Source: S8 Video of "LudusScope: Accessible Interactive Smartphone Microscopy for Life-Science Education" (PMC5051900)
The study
The authors build a low-cost, 3D-printed smartphone microscope for teaching. Live Euglena gracilis, a single-celled swimming organism that responds to light, are held in a thin microfluidic chamber (6.5 mm x 6.5 mm x 170 µm). Four LEDs around the sample, operated with a joystick, give directional light; a separate white LED illuminates the image. Phone apps track chosen cells by image recognition (green colour, size and shape) and calculate their velocity from changes in position.

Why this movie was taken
It demonstrates the app for measuring and comparing swimming speed under two conditions (the paper's example is light on versus light off). It shows the app screen, including menus, a live microscope view, speed readouts in mm/s and a statistics window. Green bars are Condition 1 and blue bars Condition 2, one bar per measurement. Which light setting is Condition 1 is not stated. The cells carry no fluorescent marker. Euglena are about 50–80 µm long. Speed is real-time; no frame interval is given.

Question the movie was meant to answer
How does the swimming speed of Euglena compare between the two light conditions, and how much do individual measurements vary?

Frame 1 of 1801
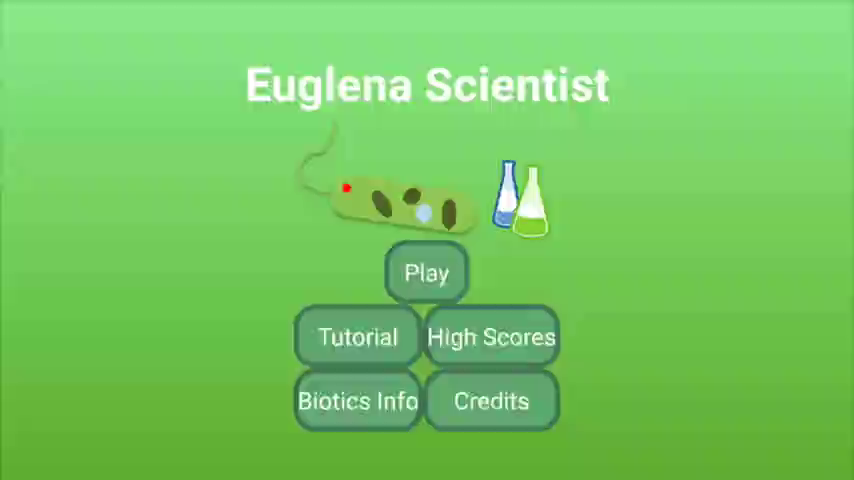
The system is *Euglena gracilis*, a single-celled alga that swims by beating one long flagellum at its front end. The app's opening drawing shows the parts that matter: the flagellum, the eyespot near its base, and dark bodies that probably stand for chloroplasts, whose chlorophyll also gives the tracker its colour cue. From other work, the flagellum pulls the cell forward while the body rolls about its long axis, tracing a helix, typically at around 0.1 mm/s. A photoreceptor at the flagellar base contains photoactivated adenylyl cyclase, which makes cAMP in blue light. As the cell rolls, the eyespot is thought to shade this receptor periodically, so light direction becomes a timed signal that alters the beat and steers the cell.

The experiment asks something narrower: whether light condition changes swimming speed as well as direction, and how far individual measurements scatter. Some scatter is expected from differences between cells, from turning, and from the 170 µm chamber depth, which lets cells tilt so that the tracker sees only the in-plane part of their motion.

No living cell is visible yet; this is a menu with a drawing. The cells' speed, behaviour and light exposure are therefore still unknown.

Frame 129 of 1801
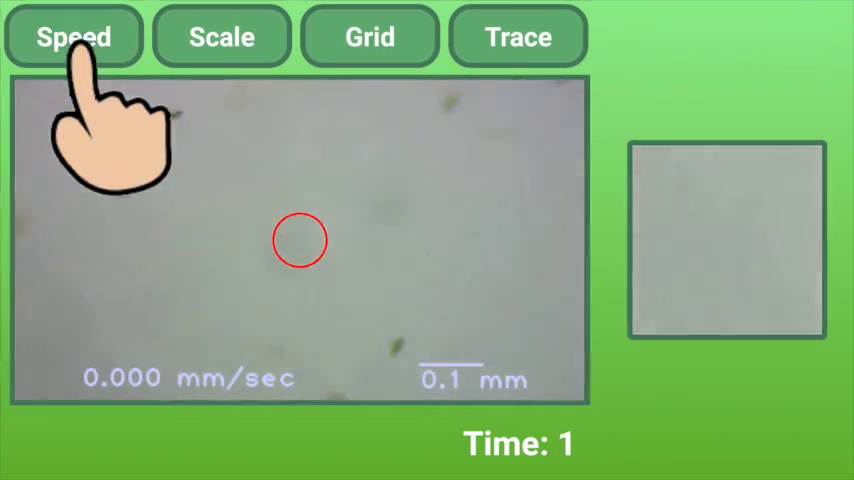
Living *Euglena* now come into view, and they are probably already swimming freely. The clearest cell, a small pigmented spindle near the lower edge, seems to have moved inward by most of a 0.1 mm scale bar as the timer went from 0 to 1. If it is the same cell, that fits flagellar swimming at roughly 0.1 mm/s, although the beating flagellum is too fine to resolve here. Chloroplasts probably give the cells their dark, greenish contrast. Some cells are blurred, as expected if they occupy different depths.

The 0.000 mm/sec readout does not mean the cells are still: the target circle is empty, so no cell is being measured. The clear cell spans only about 0.04 mm, shorter than the 50–80 µm expected. It may be tilted or contracted, or the scale may be off, which would bias absolute speeds. The field darkens, but this could be camera exposure adjustment, so I would not call it a light stimulus.

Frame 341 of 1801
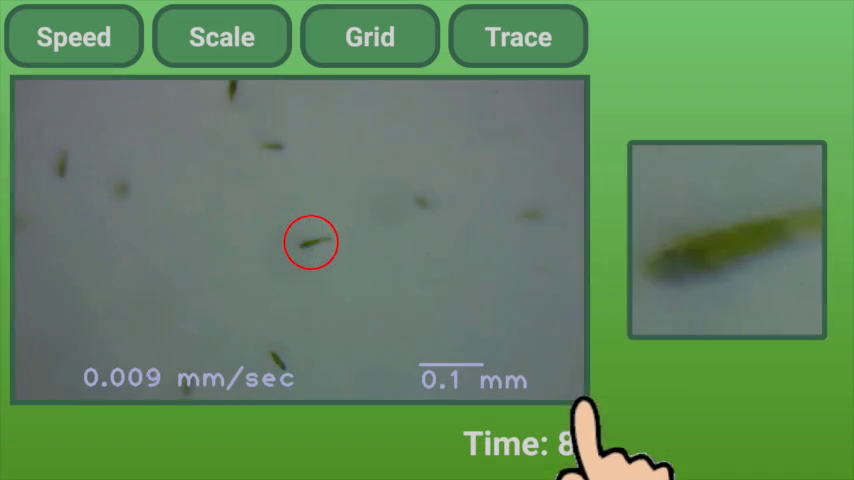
The *Euglena* keep redistributing through the chamber, and one now lies inside the target circle. It is extended, about 0.05 mm long, with a chloroplast-rich middle, a blunt end (probably the front) and a tapered tail. That length matches the lower end of the expected range, which makes a gross scale error less likely; the shorter cell noted earlier was probably tilted or contracted.

The 0.009 mm/sec readout is about a tenth of typical swimming speed, but I would not call this cell slow. The circle has moved only about 0.02 mm from its empty position, so tracking may have just begun. Neighbouring cells point in different directions, giving no sign of shared steering by light, and the dimming comes from the app's dialog.

Each measurement will follow a cell for 3 seconds, five per condition. In other work *Euglena* roll about once or twice a second, so this averages over several turns of the helix, while differences between cells remain.

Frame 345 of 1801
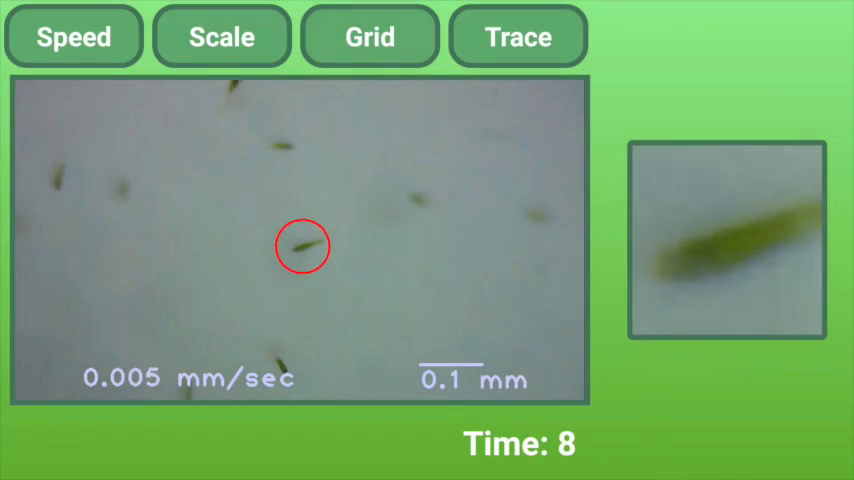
The tracked *Euglena* is swimming with its blunt end leading, roughly along its long axis, which supports the earlier guess that this end is the front, where the flagellum pulls. It advances about 0.015 mm. The app's timer ran from 1 to 8 over the previous 212 frames, so four frames last roughly 0.13 s, giving about 0.1 mm/s, an ordinary *Euglena* speed. The 0.005 mm/sec readout therefore badly understates this cell's motion, probably because the calculation has only just started or updates late.

Neighbouring cells shift by similar amounts in different directions, while one blurred cell barely moves. Chamber flow would carry them together, so the cells are propelling themselves, again without shared steering. The pigment pattern in the tracked cell's front half changes slightly. Body rolling could do this, since a turn takes about 0.5–1 s in other work, but so could blur. The field brightens because the dialog closed, not from a light stimulus.

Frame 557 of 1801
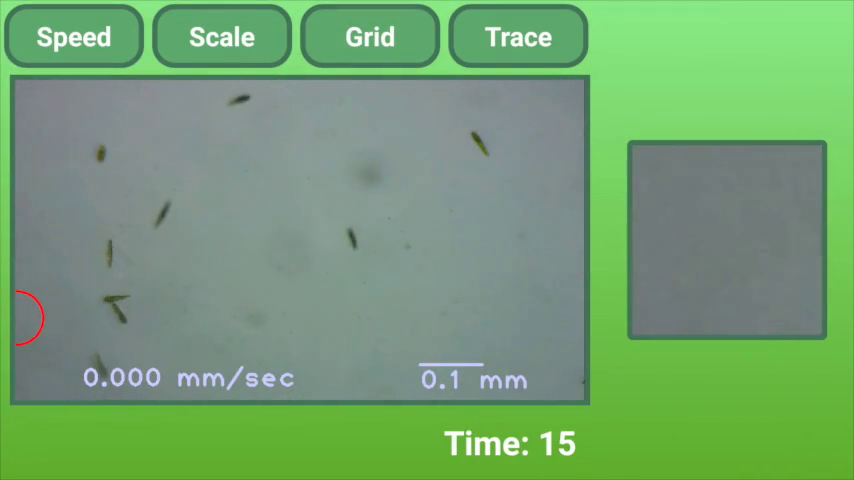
The tracked *Euglena* swims steadily, covering about 0.46 mm in 4.7 s, or 0.09–0.10 mm/s, before leaving the view blunt end first. Its nearly constant pace suggests a regular flagellar beat, although the flagellum is not resolved. The readout climbs to 0.091–0.099 mm/s, matching this motion, so its low start was a calculation lag. Its later fall to zero follows loss of the target, not the cell stopping.

A neighbour heading roughly the same way covers more ground per second, about 0.135 mm/s, showing real variation between cells in the same light. Others take different headings, so shared steering is still not evident.

About 2 s in, the whole field sharpens and slides by about 0.06 mm, fixed smudge included, so some of the blur I attributed to depth was focus. The blurred cell that barely moved slides with it and proves to be short and rounded. Afterwards it stays put even as a swimmer passes within a cell's width, perhaps attached to the chamber, which argues against flow carrying the swimmers. The tracked cell's paler tail now shows clearly and curves slightly late in the run, perhaps through its flexible pellicle or body rolling.

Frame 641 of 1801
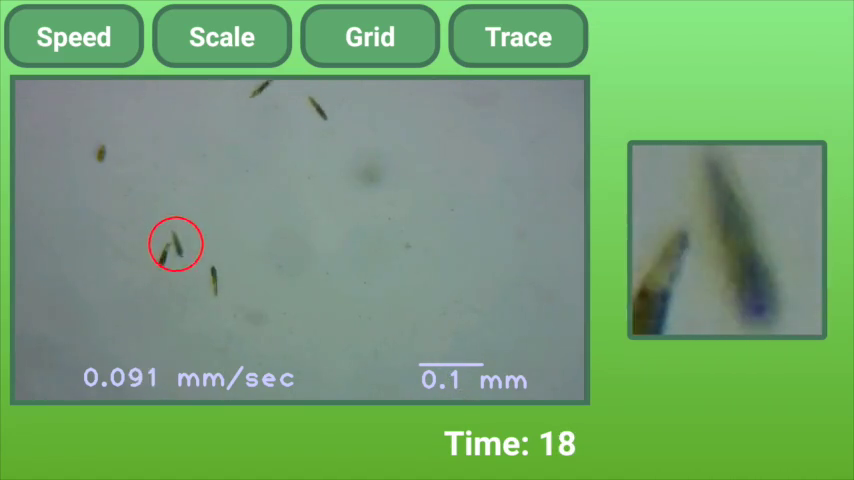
The newly selected *Euglena* swims steadily with its dark, blunt end leading, covering about 0.27 mm in 2.7 s, or 0.10 mm/s. The readout of 0.084–0.092 mm/s is somewhat lower, perhaps because it is still catching up after the tap. A neighbour entering the same target circle swims faster, at roughly 0.14 mm/s, adding to the evidence that speeds differ between cells under the same illumination.

Swimmers cross without obvious recoil or turning. The tracked cell looks blurred beside its sharp neighbour, so they probably pass at different depths. Close passes could nevertheless make the tracker switch cells and mix two speeds. The earlier reading of up to 0.019 mm/s came from a different cell passing through the abandoned circle, so it is not that cell's true speed.

Cells move both up and down the field, so there is still no collective phototaxis. The short, rounded cell remains in place, supporting attachment or inactivity and self-propulsion of the others.

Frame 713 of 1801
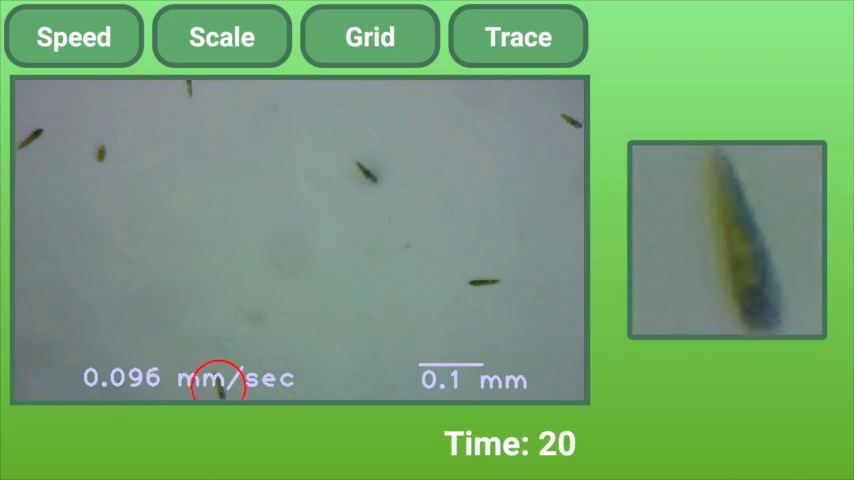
The tracked *Euglena* keeps a steady pace and nearly straight heading, covering about 0.24 mm in 2.4 s, or 0.10 mm/s, until it reaches the lower edge of the view. A regular flagellar beat probably sustains this. The readout rises to 0.096–0.097 mm/s, now close to the cell's own motion, which supports a start-up lag. The tracker kept this cell after the close pass, so the feared swap did not happen.

The spread among cells widens. One upward swimmer makes about 0.13 mm/s, while another, moving diagonally, makes only about 0.055 mm/s. That slow cell still looks about 0.045 mm long, so tilt alone is unlikely to halve its apparent speed; a weaker beat or a different physiological state is more likely.

Yellow-green patches shift along the tracked cell's front half, consistent with chloroplasts turning past as it rolls, though blur could contribute. Headings remain mixed, with no shared steering.

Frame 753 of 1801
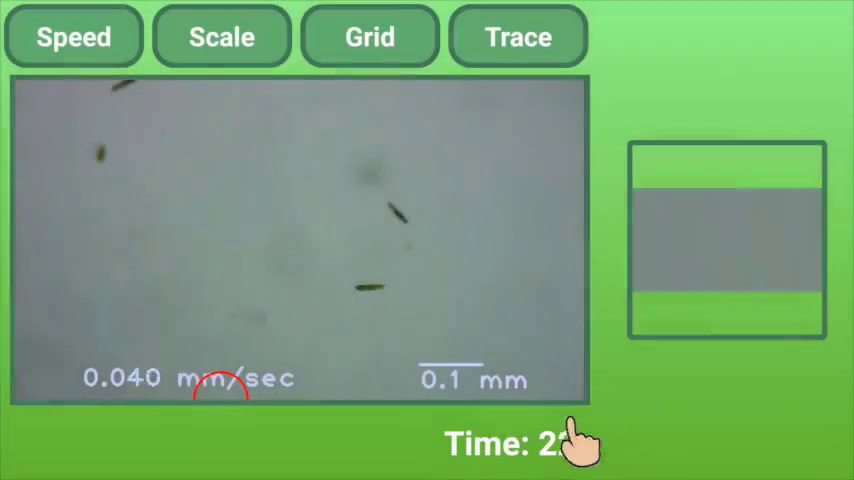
The *Euglena* keep swimming at individually steady speeds, while the tracked cell leaves through the lower edge of the view. The app's first kept value, 0.091 mm/s, is an ordinary cruising speed but a little below the 0.10 mm/s I estimated from this cell's own path. The readout then sinks gradually to 0.040 around an empty circle. This is not a cell slowing down; it suggests a running average, which would also explain the slow start-up and perhaps the low saved value.

The spread between cells persists over about 1.3 s. One cell swimming level and another climbing obliquely each make roughly 0.13 mm/s, while the slow diagonal cell still makes only about 0.06 mm/s, despite looking about 0.05 mm long. Its persistent slowness favours a lasting difference in flagellar drive over a brief pause. Headings remain mixed, and the short, rounded cell stays put, so a shared light response or flow is still not evident.

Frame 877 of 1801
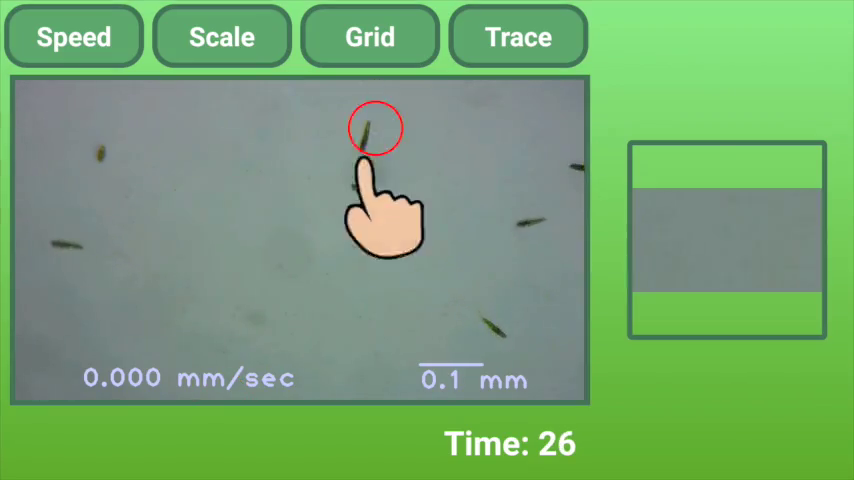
The *Euglena* keep their own cruising speeds over about 4 s, which strengthens the case for lasting differences between cells. The slow diagonal swimmer covers about 0.24 mm, still just under 0.06 mm/s, without stopping or speeding up. The level swimmer makes about 0.12 mm/s, and a newcomer heading across and up makes nearly 0.15 mm/s. Flagellar beat or physiology probably differs between them, so which cell is picked could shift a five-measurement mean as much as a modest light effect.

The level swimmer's path bends gently while its pace barely changes, so it can steer without an obvious cost in speed. Other cells head differently, giving no sign of shared phototaxis. The rounded cell remains in place.

The next cell chosen swims down with its darker end leading, at roughly 0.11 mm/s over its brief time in view. Its 0.000 mm/sec readout is left over from the empty circle, where the value had decayed to zero, as a running average would.

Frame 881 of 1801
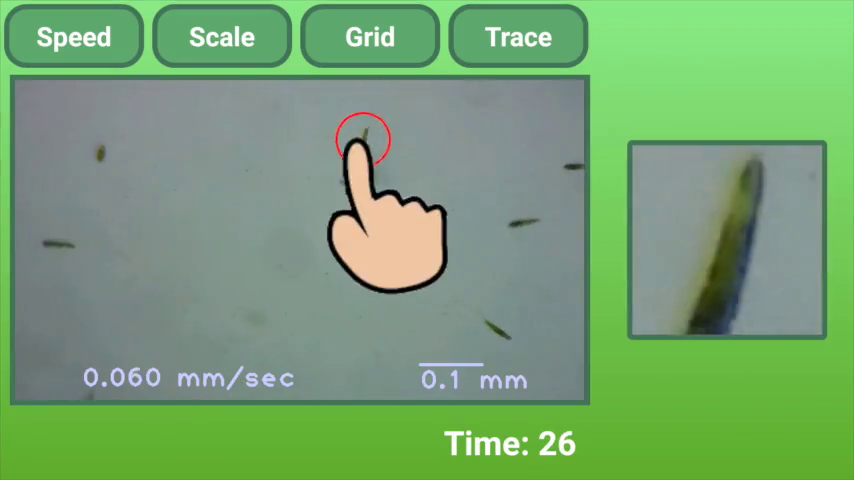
The newly selected *Euglena* keeps swimming with its chloroplast-rich end leading: its visible tail tip advances about 0.012 mm in roughly 0.13 s, or 0.09 mm/s, although the hand icon hides the front. The enlarged view shows the trailing end, narrow and paler, probably because few chloroplasts reach the tapered posterior. The yellow edge on one side and blue on the other are probably lens colour fringing, not a lopsided pigment layout, and no eyespot or flagellum is resolved.

The readout jumps from 0.000 to 0.060 mm/s almost at once. The cell did not accelerate; the target circle moved about 0.027 mm as it locked on, more than the cell itself, so the jump may add false speed. My slow start-up therefore does not apply to every measurement, and early values can err either way.

The level swimmers each make about 0.09–0.1 mm/s and the diagonal cell about 0.055, so the spread persists. Headings stay mixed and the rounded cell stays put.

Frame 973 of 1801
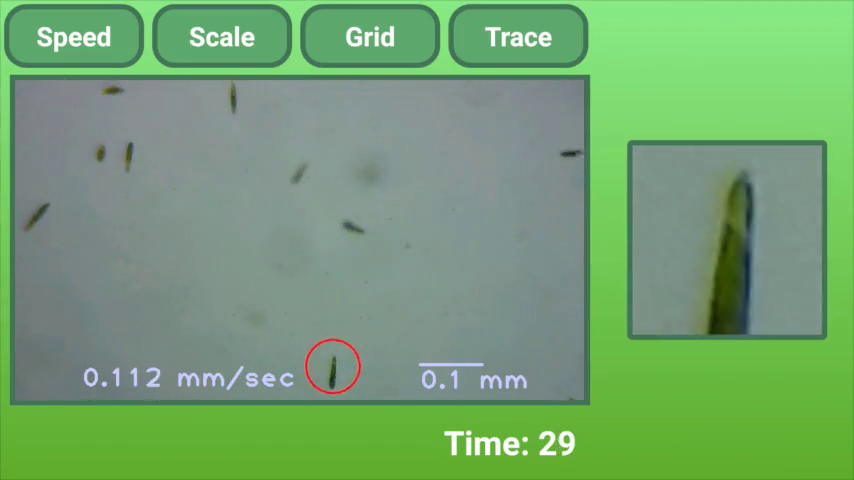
The tracked *Euglena* cruises at almost constant speed with its dark end leading, covering about 0.36 mm in 3.1 s, or 0.115–0.12 mm/s. A steady flagellar beat would produce this. The readout settles at 0.110–0.115 mm/s within about a second, so this measurement is close to the cell's own motion and any lock-on error has mostly washed out.

The former level swimmer slows from about 0.11 to 0.07 mm/s in the plane as it bends upward. It also shortens from about 0.05 to 0.035 mm and blurs, so it is probably tilting out of the plane rather than weakening its beat. The slow diagonal cell stays long at about 0.06 mm/s, so tilt still does not explain its pace.

Near the right edge, what seems to be one cell swings through several orientations while barely moving. It is probably turning tightly through an altered beat, although loose attachment is possible. Other headings remain mixed, so this does not look like a shared light response.

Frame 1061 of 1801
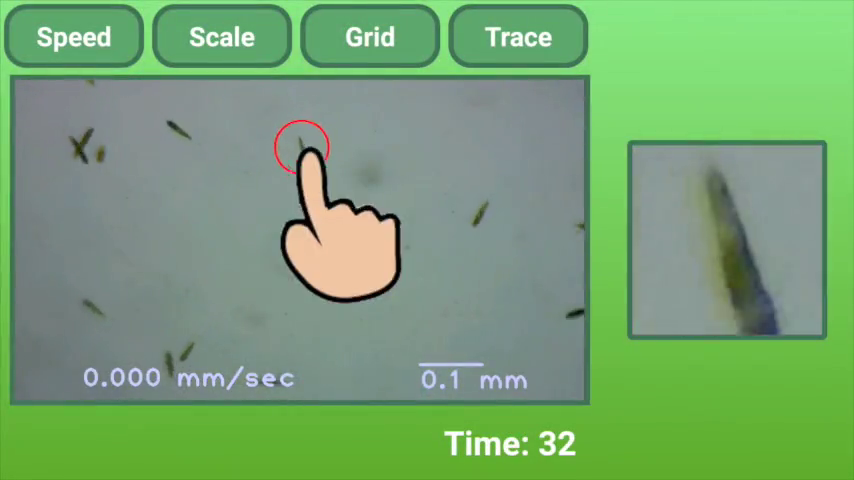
The *Euglena* keep swimming at their own speeds, even where paths cross. The cell heading up and left makes about 0.10–0.11 mm/s and overlaps a downward swimmer, but both continue without recoil or reversal. They probably pass at different depths, or any contact is too slight to reset the flagellar beat. The downward swimmer also bends its course gradually with little loss of pace.

The slow diagonal cell has left the view, but it was not unique. A second slow cell, which came in from the opposite side, climbs past the stationary rounded cell at only about 0.045 mm/s, while others make 0.08–0.13 mm/s. It also looks fully extended, so tilt alone is unlikely to explain its pace. It now overlaps a faster swimmer beside the rounded cell; the outcome is not yet visible.

The saved 0.109 mm/s is near this cell's earlier path speed and about 20% above the first measurement, a difference that cells and lag can produce without a light effect. After the cell exits, the readout falls almost linearly to zero in about 2 s, supporting a running average roughly that long. The next cell swims down, pale tapered tail trailing, at roughly 0.13–0.14 mm/s; its zero readout is left over. Headings stay mixed.

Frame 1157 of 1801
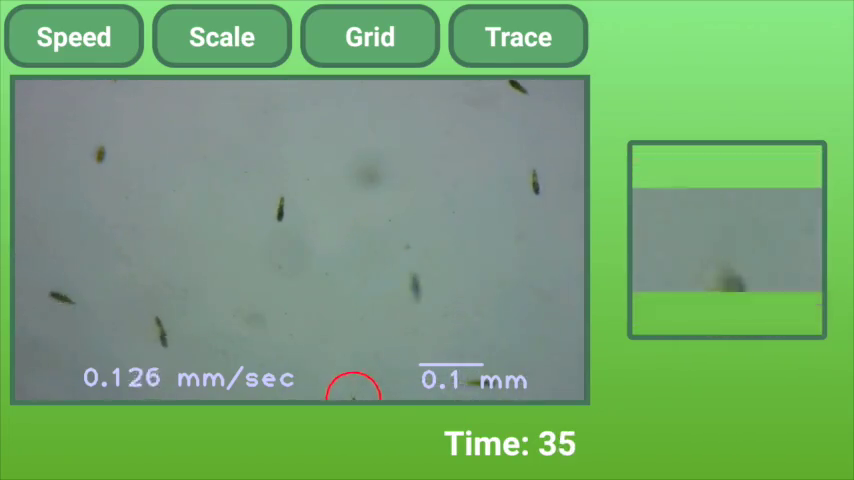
The tracked *Euglena* is the fastest target so far, holding about 0.13–0.14 mm/s while its course bends gently. The readout rises to 0.134–0.139 mm/s, so this value reflects genuine cell motion. Pigmented patches shift in its enlarged tail while the fringes along its edges stay fixed, consistent with chloroplasts rolling past beneath lens fringing.

A neighbour makes a sharp turn. It cruises at about 0.07–0.08 mm/s, then nearly stalls and shortens from about 0.05 to 0.03 mm for roughly half a second, as if tipping toward the viewing axis. It lengthens again, blurred, and its body sweeps through about 110° in half a second, from lying across the field to nearly upright. In other work *Euglena* turn by switching between a forward and a turning flagellar beat (PMC11588070); that probably happens here, although the flagellum is not resolved. No other cell turns with it, so it does not look like a shared light response.

The overlapping cells beside the stationary rounded cell separate cleanly. The slow one continues upward at about 0.045 mm/s and the other downward at about 0.10. A third swimmer then crosses the slow cell without reversing, so close passes leave speeds largely intact. Cells advance unevenly but together from moment to moment, which uneven playback explains better than biology.

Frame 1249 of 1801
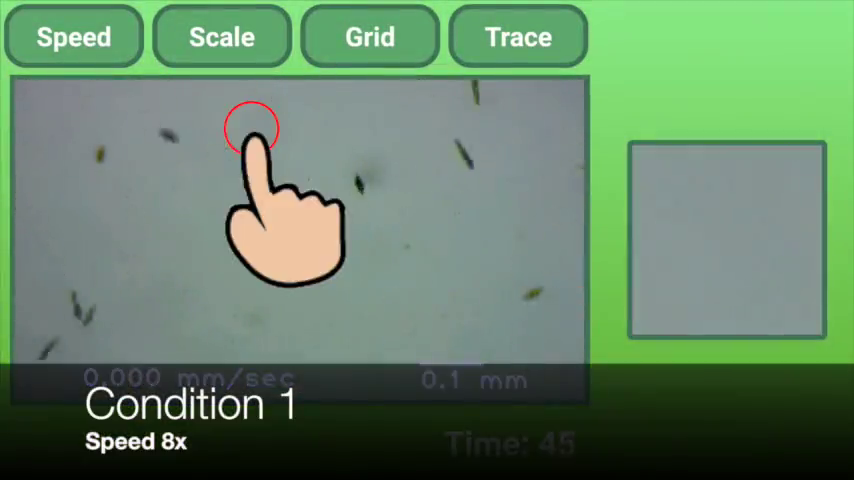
The turning *Euglena* completes a U-turn. After passing through a nearly upright posture it swings to a clear diagonal and swims back up and away, roughly opposite to its earlier course. It makes about 0.09, then 0.065, then 0.08 mm/s and stays extended but blurred, so it has probably changed depth as well as heading. A short spell of turning beat followed by forward swimming would do this. Two neighbours swim down at about 0.115 and 0.16 mm/s, so the spread between cells persists.

The third saved speed is 0.128 mm/s, against 0.091 and 0.109 earlier, a 40% range within Condition 1. With only three cells, and different ones, this rise is probably sampling rather than acceleration. A passing blurred cell is then picked up by the abandoned circle at 0.127 mm/s before it leaves the view, so the tracker can choose a cell nobody tapped.

The 8x label and the timer's jump from 37 to 45 explain the abrupt rearrangement of cells; they are not suddenly swimming faster. The rounded cell holds its place throughout these 10 s, so it is probably attached or inactive. Headings stay mixed, giving no sign of a shared light response.

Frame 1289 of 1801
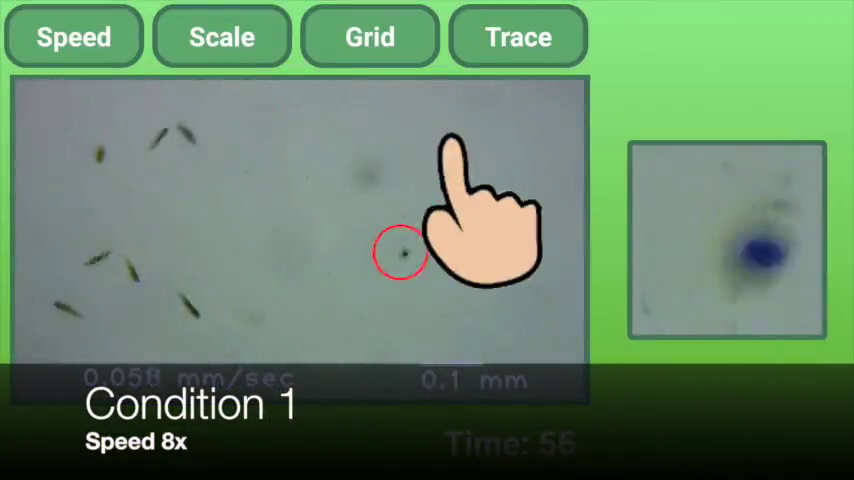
The tracked *Euglena* is probably turning in three dimensions. Over about 2 s its enlarged body goes from a short oval to a long, sharp, extended form, then to a dark, blurred spot roughly a cell's width across, as expected end-on. Contraction would not bring such quick elongation and shrinking, though a tracker swap between neighbours remains possible. The fixed speck nearby shows separately as a faint mark beside the spot, so the target is not that speck. The circle moves about 0.13 mm in 2.1 s, or 0.06 mm/s, matching the 0.058 mm/sec readout; this is only the in-plane part, so the cell's true speed could be higher. At 0.1 mm/s the 170 µm chamber allows less than 2 s of vertical swimming, so this posture should be brief.

A second, short cell, 0.03–0.04 mm long, keeps a steady 0.07–0.075 mm/s for about 3 s. Tilt may hide part of its speed too.

The 0.000 mm/s offered as measurement 4 came from an empty circle and was refused. Most visible swimmers lie on the rounded cell's side at the end, but their orientations are mixed and the cells are few, so this is weak evidence for phototaxis. The rounded cell has not moved.

